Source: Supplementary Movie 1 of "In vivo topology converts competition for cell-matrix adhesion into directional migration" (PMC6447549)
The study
The authors examine how neural crest (NC) cells respond to two secreted signals, Sdf1 and class 3 semaphorins (Sema3A, Sema3F), in embryos and in culture.

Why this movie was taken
It gives a live view of NC cells in hosts treated to reduce Sema3A. Control NC cells carrying H2B-mCherry (a nuclear label, shown in greyscale) were grafted at stage 18 into living host embryos. The grafted cells are untreated for Sema3A; only the hosts differ. Four panels: top left, host with control morpholino (MO); top right, Sema3A MO; bottom left, Sema3A guide RNAs (gRNAs) plus active Cas9; bottom right, the same gRNAs plus dead Cas9 (cannot cut DNA; used to block transcription). The eye is labelled in each panel. Opening text card. 5X objective, one picture every 10 min for 6 h, starting 4 h after grafting. No clock or scale bar is visible in the frames supplied.

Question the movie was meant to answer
How do grafted control NC cells move and distribute over time in control hosts and in hosts treated to reduce Sema3A?

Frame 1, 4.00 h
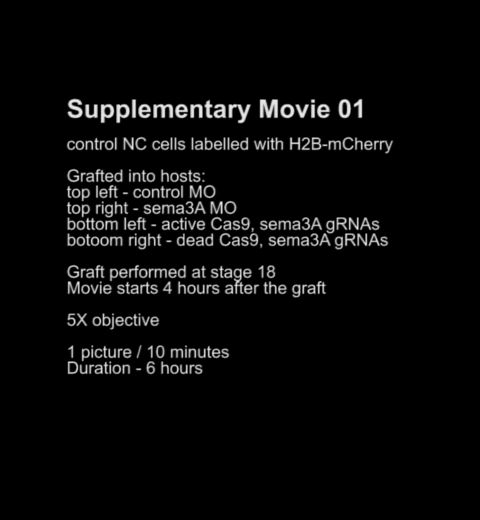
Cephalic neural crest cells arise at the border of the neural plate, loosen their epithelial contacts and migrate ventrally beneath the head ectoderm. They normally travel as separate streams, passing around the eye and into the pharyngeal arches, where they form much of the facial skeleton. Other work in Xenopus shows that Sdf1, made by the placodes and detected through Cxcr4, promotes their protrusions and adhesion to the matrix. Class 3 semaphorins in the surrounding tissue act through neuropilin–plexin receptors, which can lower Rac activity and cell spreading, and are classically thought to keep crest out of stream borders.

The experiment changes only the host. Because the grafted crest is untreated, a difference in its movement would point to the environment it meets. Sema3A is targeted in three ways: by morpholino at the RNA, by active Cas9 at the gene (probably mosaically), and by dead Cas9 at transcription. Agreement among them would argue against an off-target effect of any one. If Sema3A only fences the streams, its loss should let cells stray; if crest also needs it to advance, they should lag.

This frame is only the title card, so it shows no H2B-mCherry nuclei. Four hours after stage 18 grafting, the cells have probably begun emigrating, but that remains to be seen.

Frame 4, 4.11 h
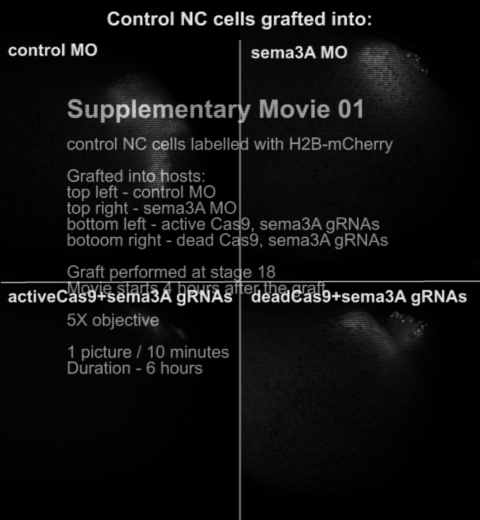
The grafted crest now comes into view in all four hosts, already occupying different extents of the head. In the control host, H2B-mCherry nuclei form a long band reaching from the dorsal graft site ventrally, consistent with cells that have already left and are advancing as a group. In the Sema3A MO host they form a more compact patch near the dorsal margin; in the dead Cas9 host a short, oblique band stays close to that margin, and in the active Cas9 host only a faint, small dorsal patch shows.

If the grafts started alike, crest in the Sema3A-reduced hosts has probably advanced less during the four unseen hours, which fits the lagging possibility better than straying. Graft size, placement, or embryo tilt could also produce this difference, so the coming hours must test it. The rising signal is a fade-in from the title card, not new reporter expression, and no migration can yet be measured.

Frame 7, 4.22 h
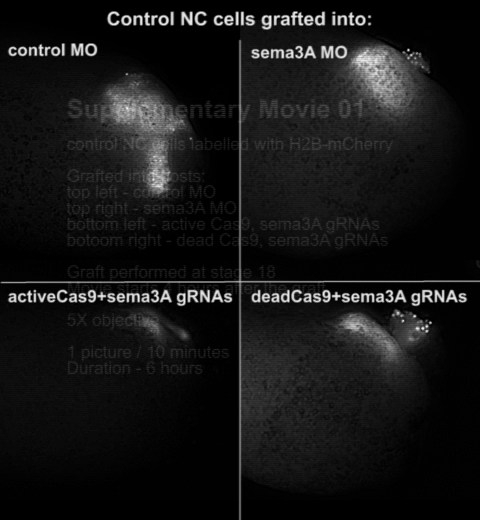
The grafted crest is already creeping ventrally in the Sema3A MO and dead Cas9 hosts, although the fade-in hides most of it. Three pictures, about 30 min, separate this frame from the last, and in that time the ventral edge of both grafts gains a little ground while the control's leading tip hardly moves. The organisation of each graft is now readable. In the control host, the crest has kept a broad dorsal mass and sent a narrow, well-bounded stream ventrally, its H2B-mCherry nuclei densely packed to the tip. Such a shape suggests collective advance along a confined path, probably with Sdf1 encouraging forward movement and surrounding inhibitory tissue keeping the flanks sharp.

No comparable stream extends from the grafts in the Sema3A-reduced hosts. The crest stays as one wide patch in the MO host, a dorsal band in the dead Cas9 host and a faint patch in the active Cas9 host. The short bright streak along that host's head margin lies outside the patch and is probably graft or wound tissue at the surface. Bright, rounded bodies beside the head in the MO and dead Cas9 hosts are possibly extruded graft cells, so incomplete healing remains an alternative to slower migration.

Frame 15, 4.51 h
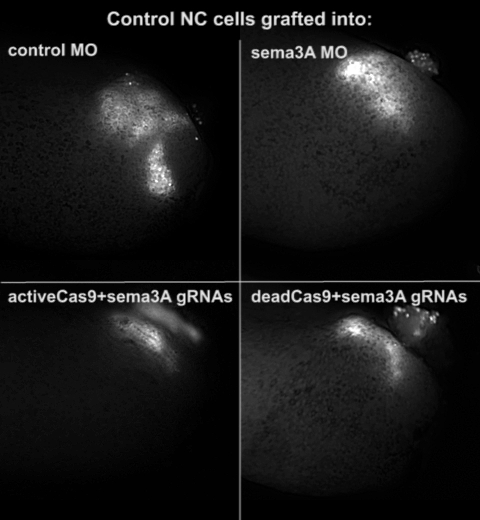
The control host's crest is separating into distinct populations. The neck joining the ventral stream to the dorsal mass has thinned to a taper, while the stream's tip has widened and barely advanced. Trailing cells are probably catching up with the front faster than the dorsal mass replaces them, though cells at the neck may also have moved deeper. A thin arm of the dorsal mass and the stream now border a dark, rounded area, probably the eye, which crest must go around.

Crest in the Sema3A-reduced hosts is moving too. The MO graft's ventral edge has crept forward, still as one broad sheet, and the dead Cas9 band has bent ventrally into a short prong. This points to delay rather than arrest, so untreated crest can start moving in these hosts but has not formed a long stream. The active Cas9 patch looks longer, but its simultaneous brightening and sharpening suggest a change of focus or tilt, so its advance is uncertain.

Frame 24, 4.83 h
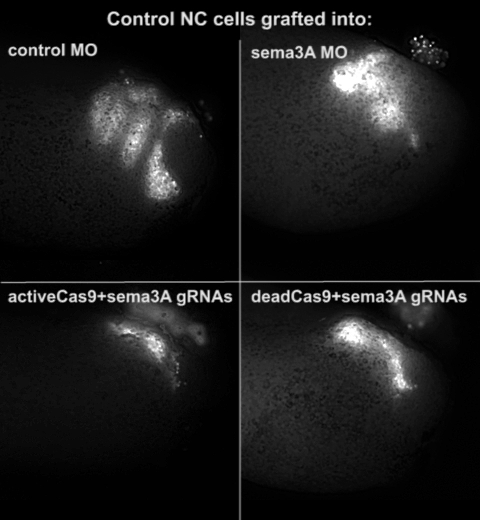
The control host's crest is now dividing into the classic cephalic streams. The dorsal mass has split along dark, crest-free gaps into a middle stream, probably hyoid, and a broader posterior population, probably branchial. The leading stream, probably mandibular, has curved along the back of the eye, its tip broadening forward beneath it. Its taper, earlier attributed to trailing cells catching up, may partly reflect cells hugging the eye. In other work, Eph–ephrin signals, semaphorins and placode interactions keep such streams apart, but the movie cannot say which acts here.

Crest in the Sema3A-reduced hosts advances without comparable subdivision. The MO graft has narrowed into a dorsal cluster, a ventral lobe and a small leading tip; the dead Cas9 prong has lengthened, still joined to its dorsal cluster. In the active Cas9 host, scattered nuclei now show at the front of the arc, though sharper focus may have revealed them. Slower progress and weaker stream separation therefore coincide, but late separation could simply follow from delay.

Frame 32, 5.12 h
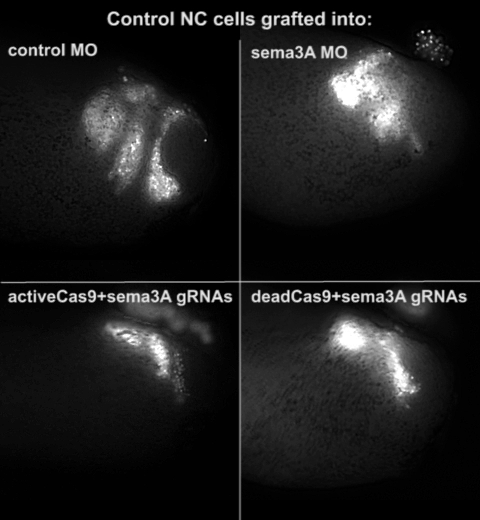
The control host's crest streams now advance at different rates. The probable hyoid stream gains the most ground, its tip frayed into two short points, and the branchial population has rounded and bulged ventrally. The mandibular tip barely advances, but H2B-mCherry nuclei now form a continuous strip behind the eye, rejoining its dorsal arm. This supports cells hugging the eye over simple depletion of the neck. The mandibular stream had a head start, so its front may have reached its arch territory while later streams catch up.

Crest in the Sema3A-reduced hosts still creeps forward. In the MO host, the dense rear cluster pushes its rounded edge ventrally at least as far as the lobe ahead of it, deepening the notch between them, while the thin leading tip gains little ground. The dead Cas9 prong lengthens slightly, its dorsal cluster remaining dense. The active Cas9 arc thickens and extends behind scattered front nuclei, making real advance more likely than focus alone. The MO notch hints at late subdivision, so delay remains plausible, but no host shows obvious straying into a stream-free gap.

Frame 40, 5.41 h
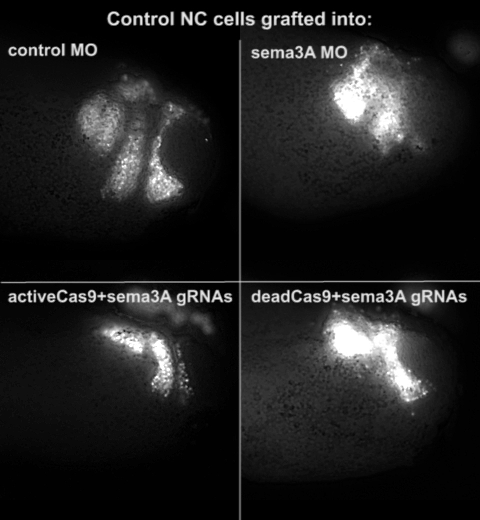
The control host's hyoid crest is catching up with the mandibular crest: the probable hyoid stream has lengthened and thickened until its tip lies almost level with its neighbour. The mandibular front gains little ventral ground but spreads forward beneath the eye, consistent with cells settling into arch territory. Dark gaps persist as the streams fill out, so their boundaries still hold.

Crest in both Cas9 hosts now forms recognisable streams. The dead Cas9 prong, probably mandibular, curves behind a smooth, dim area that is probably the eye and splays forward at its tip, much as control crest did earlier. In the active Cas9 host, the arc has become a dense ventral prong, notched off from the dorsal band behind it and parted by a narrow gap from the loose file of nuclei in front. That file is probably sparse mandibular crest, which would make the prong hyoid. The MO graft's notch has deepened and its ventral lobe has sharpened, while its thin tip stops advancing and loses contrast beside a pigment spot. Subdivision is therefore beginning late, which strengthens delay over lost boundaries, but the dead Cas9 host still has no second stream and the MO lobes stay joined.

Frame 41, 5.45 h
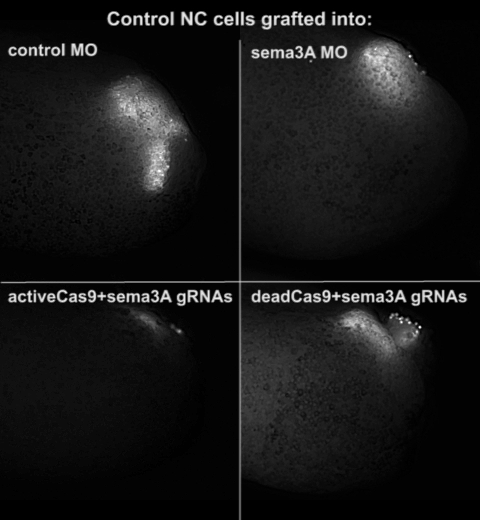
The crest has not retreated: the movie has restarted, returning all four hosts to their opening arrangement. Even the bulging tissue beside the dead Cas9 graft, tipped with bright rounded cells, is back, and living crest could not undo its streams in every host at once. The first pass held 39 pictures, which at one per 10 min span about 6.3 h, so it covered the whole recording. The hour labels therefore understate real elapsed time more than fourfold, and the streams formed over hours.

The restart puts start and finish side by side. Control crest began with one ventral stream below a broad dorsal mass and ended as three separate populations. Crest in the Sema3A-reduced hosts began without a stream. By the end, the active Cas9 host had a dense prong between a loose file and a dorsal band, the dead Cas9 host a single prong joined to a dense cluster, and the MO host a lobed patch. Their fronts nevertheless moved four to five times as far as the control's already advanced mandibular tip. Much of their deficit was therefore present at the start, which fits delay, though slow graft healing could also cause a late start.

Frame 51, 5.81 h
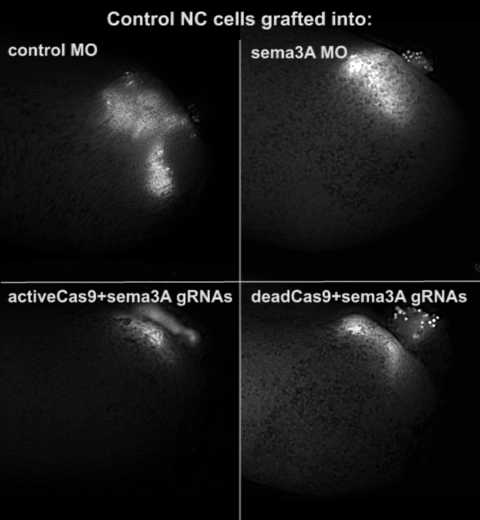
Crest in this replayed early phase is dispersing from its grafts in every host, so the interval lets us re-examine the same cells but adds no independent evidence. In the control host, the leading stream gains little ground: its neck thins while its tip broadens. The ventral edge of the dorsal mass becomes uneven, probably an early sign of the later streams. The MO graft lengthens ventrally as an undivided sheet, with H2B-mCherry densest dorsally, and the dead Cas9 band bends into its prong. Both fronts move more than twice as far as the control's leading tip, so this crest is actively migrating; it starts from farther back.

Healing also differs among hosts. Clumps of bright, rounded cells, probably shed graft or wound tissue, swell beside the MO and dead Cas9 grafts, while the control loses only a few specks. In the active Cas9 host, a smooth, out-of-focus body lifts away from the patch, uncovering the crest beneath. Cell loss or poor healing could therefore contribute to the lag, though the attached crest still moves.

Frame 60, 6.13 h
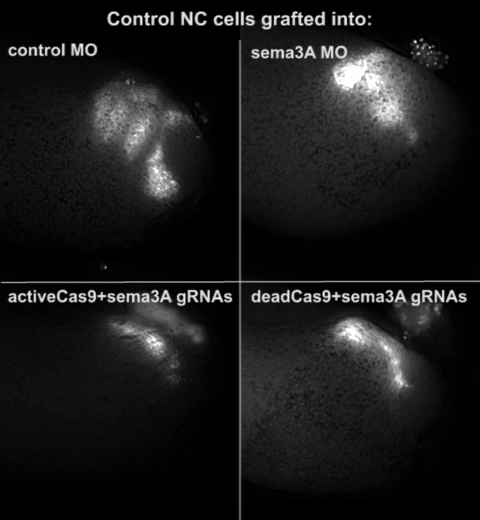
Crest in this replay passes again through the phase when streams take shape, so its value is the order of events rather than new evidence. In the control host, the probable hyoid stream first bulges from the ventral edge of the dorsal mass, its H2B-mCherry nuclei then become denser, and dark gaps open along both sides. That order suggests cells gathering into a cohesive advancing group as the flanks clear, rather than a sheet simply being cut. Contact interactions or local repulsion could do this.

In the MO host, the sheet also condenses, into a dorsal cluster and a ventral lobe, and a small group of nuclei emerges at its tip, but no separate hyoid stream buds off. Grafted crest here can therefore still cluster and lead locally. The dead Cas9 prong lengthens gradually, staying joined to its dorsal cluster. In the active Cas9 host, a faint extension precedes the distinct front nuclei, which favours real advance, aided by focus. The cell clump beside the MO head moves clear while the attached crest keeps advancing.

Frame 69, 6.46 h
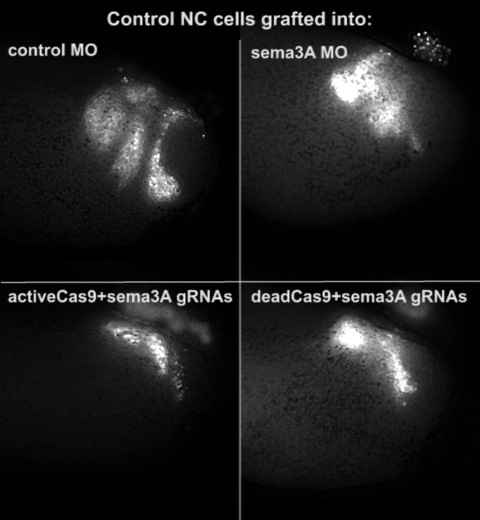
Control crest in this replay is extending its streams again, and the clearest contrast lies in which cells advance. The probable hyoid stream lengthens steadily into a cohesive column while the mandibular tip stays almost still, so control movement now comes mostly from the later stream. The strip of mandibular nuclei behind the eye sharpens, and a small cluster stays at the graft site, probably late leavers.

All fronts in the Sema3A-reduced hosts gain more ground than the control's mandibular tip. The active Cas9 prong advances about as far as the control's hyoid stream, and the MO graft's dense rear cluster nearly as far, while the MO lobe, its slender tip and the dead Cas9 prong gain less. Crest here is thus not uniformly slow once it is moving; it is mainly behind. In the active Cas9 host, individually visible nuclei form a loose file ahead of the dense arc, possibly reflecting weak cohesion or simply few cells. The dead Cas9 prong stays bridged to its dorsal cluster, which rounds up as it brightens, so these groups are not separating.

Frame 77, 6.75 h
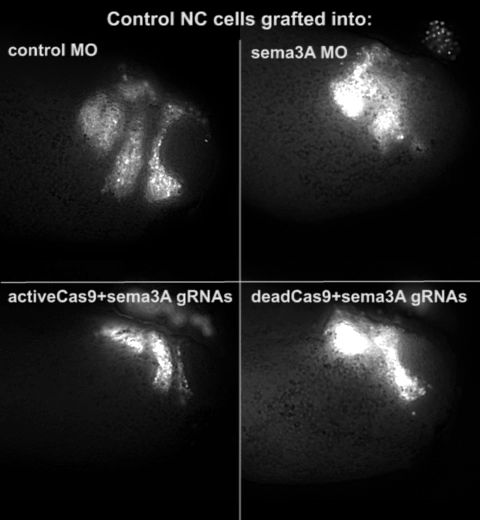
Control crest in this replay is consolidating its streams near their targets. The probable hyoid column widens and lengthens until it is nearly level with the mandibular tip, which spreads beneath the eye instead of descending. The gaps persist, so the advancing cells remain segregated.

In the active Cas9 host, the dense prong notches away from the dorsal band and gains on the loose file of nuclei beside it, which hardly descends, with a narrow gap between them. This repeats the control's order, in which a later stream catches up with a front that has slowed, so file and prong may be sparse mandibular and hyoid crest. Stream order would then survive in this host, at shorter range.

In the dead Cas9 host, the prong thickens and splays forward, while the bridge to the dorsal cluster brightens faster than either end as the cluster extends toward it. Crest is filling this space rather than clearing it, although overlying glare may exaggerate the effect. The MO notch deepens between two rounded lobes, and the slender tip stops advancing and loses contrast against the brighter tissue around it. Delayed subdivision still fits better than widespread straying, but the filled bridge shows that separation here is incomplete.

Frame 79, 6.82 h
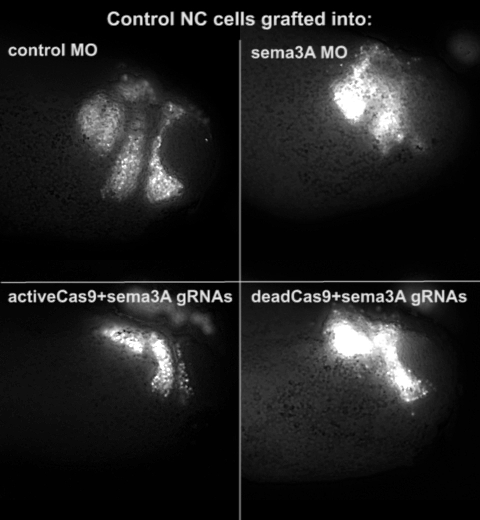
Crest in the control host is still extending its hyoid stream as its mandibular crest spreads, and the active Cas9 prong keeps pace with it over these 20 minutes. That dense prong lengthens until its tip is level with the neighbouring file, and separate H2B-mCherry nuclei now mark its end. The narrow gap persists, supporting two streams in order at short range. The dead Cas9 prong hardly descends but splays into distinct nuclei beneath the probable eye, probably as front cells loosen and spread, though its dorsal cluster has not formed a stream behind it. The MO lobes creep on slightly.

In the control host, the mandibular tip widens forward under the eye, and the three streams stay separate.

Untreated crest can therefore migrate in Sema3A-reduced hosts, but shows shorter, less separated streams and no widespread straying. That suggests host Sema3A helps crest advance and separate, perhaps by limiting its adhesion and spreading against Sdf1. In other Xenopus work, Sema3A loss only partly abolishes stream formation (PMC8714065), which fits. "Delay" remains provisional, because later catch-up is not shown and graft healing differed.

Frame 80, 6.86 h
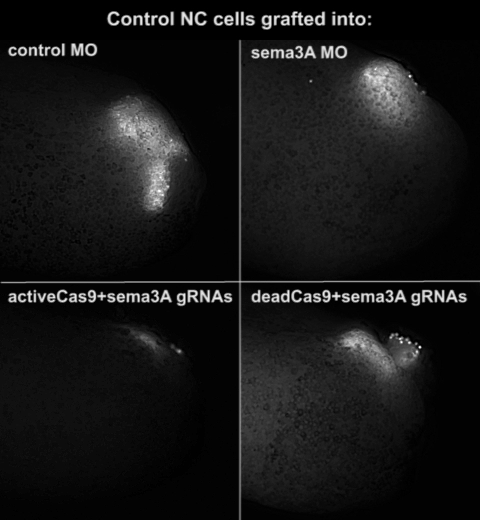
The crest has not retreated: the movie has looped again, so all four grafts return to their opening arrangement, with the dead Cas9 host's extruding tissue and its beaded rounded cells back beside the graft.

Comparing end with start shows that the hosts developed as well as the crest. A smooth eye region is distinct in the late control and dead Cas9 hosts but barely recognisable at the start, so the dead Cas9 host's short crest stream is unlikely to reflect a complete halt in head development. Its dense dorsal H2B-mCherry cluster is also much brighter late, to the point of saturating the display. Crowding of cells that fail to leave could contribute, as could thinning tissue, continued reporter production or focus, so brightness cannot measure retention.

The active Cas9 host ends with a prong between a sparse file and a dorsal band, so some stream order probably survives there. Unequal starting positions still limit the case for delay.

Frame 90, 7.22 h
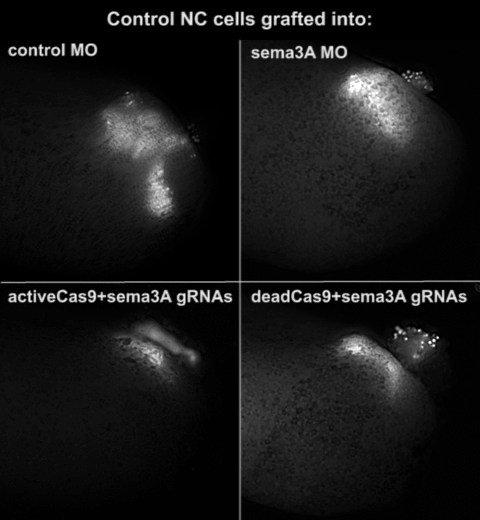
Crest in this second replay is leaving its grafts again, so these are the same cells and no new evidence for delay. They do show where the cells travel. In the MO host, dark spots, probably pigment in the host's surface ectoderm, lie over the H2B-mCherry patch as well as the surrounding skin. The patch's ventral edge advances while these spots stay level or drift slightly dorsally. Crest therefore appears to advance beneath an ectodermal cover, its normal route, which makes a completely unhealed graft less likely despite the rounded cells collecting beside it. The spots over the patch become finer, perhaps as the ectoderm thins, so dorsal brightening need not mean cell crowding.

The MO patch extends ventrally, and its dorsal limit shifts a little ventrally too. Since the overlying skin does not move with it, tilt cannot explain the lengthening, and crest is probably leaving the dorsal margin. The dead Cas9 band's bend into a ventral prong is equally directed. Control crest again narrows at its neck as its tip broadens, and active Cas9 crest becomes clearer as the overlying body lifts away.

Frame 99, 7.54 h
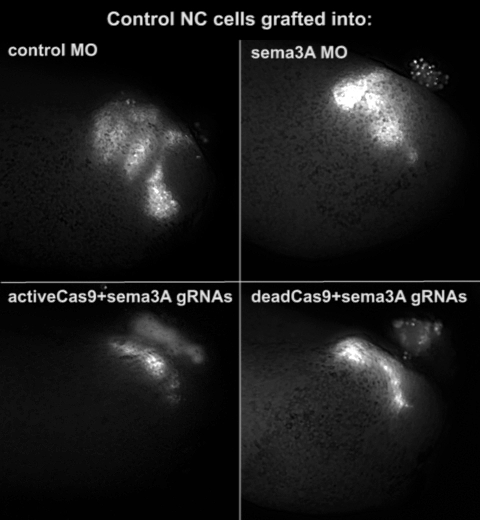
Crest in this second replay is again sorting into groups, so the evidence for delay is not new. In the MO host, the ventral sheet narrows, a faint tip emerges, and a dim neck then separates that tip from the lobe behind while the dense dorsal cluster rounds up. This order resembles the control's front-to-back separation, so the tip, lobe and cluster could be short, poorly separated counterparts of its streams, though H2B-mCherry shows no stream identity.

The dead Cas9 prong changes from a diffuse haze into a narrow file and advances about as far as the control's hyoid bulge. Even the faint outer edge of the haze moves ventrally, so sharpening alone does not explain it, although crest condensing behind the eye or coming nearer the surface may add to it. In the control host, the hyoid bulge advances as an oblique gap opens beside the almost stationary mandibular crest, consistent with local segregation during migration.

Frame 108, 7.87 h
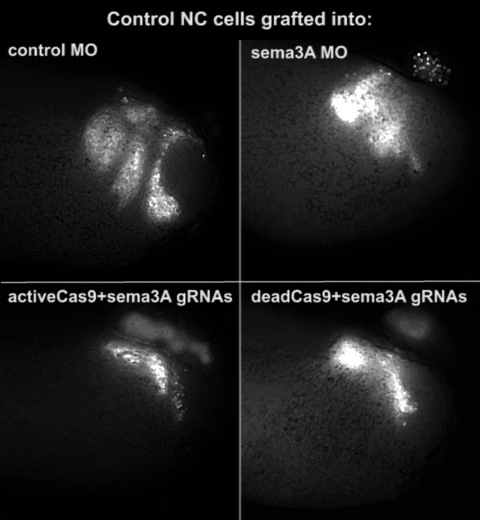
Crest in this second replay is extending its streams again, and the same cells show that the MO host's rear cluster is migrating. Its dense core and rounded ventral edge shift ventrally at least as far as the leading lobe and slender tip, while the pigment spots above it and the graft's dorsal limit stay put, so embryo tilt does not explain it. The notch therefore probably forms as two lobes push out side by side, like short hyoid or branchial outgrowths, leaving sparser tissue between them.

Control crest does this over a longer distance in the hyoid column, and the branchial group rounds off, while the mandibular tip hardly descends. Crest in the active Cas9 host advances as both a dense prong and a loose file of nuclei, the prong about as far as the control's hyoid column. The dead Cas9 prong and the edge of its dorsal cluster both gain a little ground, but the skin above them shifts the same way, so true advance of the cluster is uncertain. Rear crest can therefore advance with reduced Sema3A, and whether it is slowed more than the front cannot be said from these hosts together.

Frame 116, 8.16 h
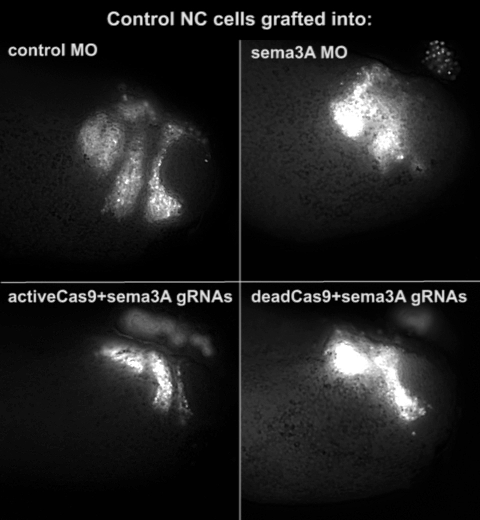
Crest in this second replay is consolidating its streams again, so these are the same cells, but the active Cas9 host now shows its order more clearly. Its loose file of nuclei narrows along the back of a faint rounded area, probably the eye, where control mandibular crest runs. The dense prong gains more ventral ground than the file, and a notch deepens between it and the dorsal band, whose ventral edge swells. File, prong and band therefore probably correspond to mandibular, hyoid and branchial crest, sorted correctly but over a shorter range. Reduced Sema3A thus seems to hinder advance more than stream order here.

The dead Cas9 prong turns forward beneath the probable eye, like control mandibular crest, with one nucleus just ahead of it. The dense core of its dorsal cluster now extends ventrally and toward the prong, and the bridge between them fills; overall brightening makes true movement uncertain. Control hyoid crest still lengthens and widens between persistent gaps, and the MO lobes creep ventrally, the rear one most, while their slender tip stays in place.

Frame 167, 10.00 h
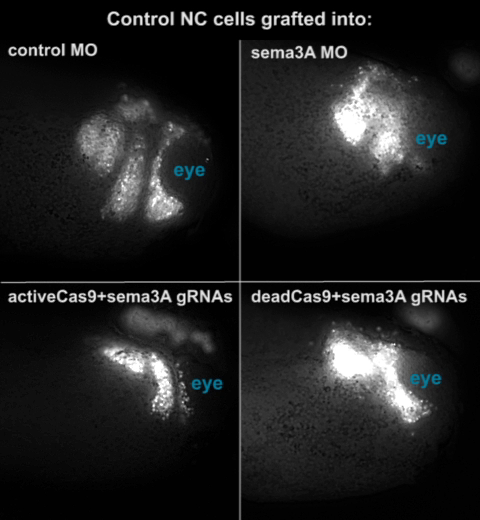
The crest reaches its final arrangement with only small further changes, because this frame is just two pictures, about 20 min, after the previous one; the last picture is then held still. The eye labels now help settle which streams formed. Control mandibular crest hugs the back of the labelled eye and broadens beneath it, separate from the hyoid and branchial groups. In the active Cas9 host, the loose file borders the eye, supporting its mandibular identity and the dense prong, now level with it, as probably hyoid. The dead Cas9 prong also passes behind the eye, so it is probably mandibular, with no long hyoid stream following. The MO host's faint tip lies below the eye, as a short mandibular front would.

A few isolated H2B-mCherry nuclei now stand out around the dorsal rims of the MO and dead Cas9 grafts. They may be stray or shed cells, or have come into focus, but most crest remains grouped. Reduced host Sema3A thus goes with shorter, incompletely separated streams rather than widespread invasion of crest-free territory, suggesting it supports advance. The unequal starts and healing remain caveats, and crest has not caught up with the control when the recording ends.

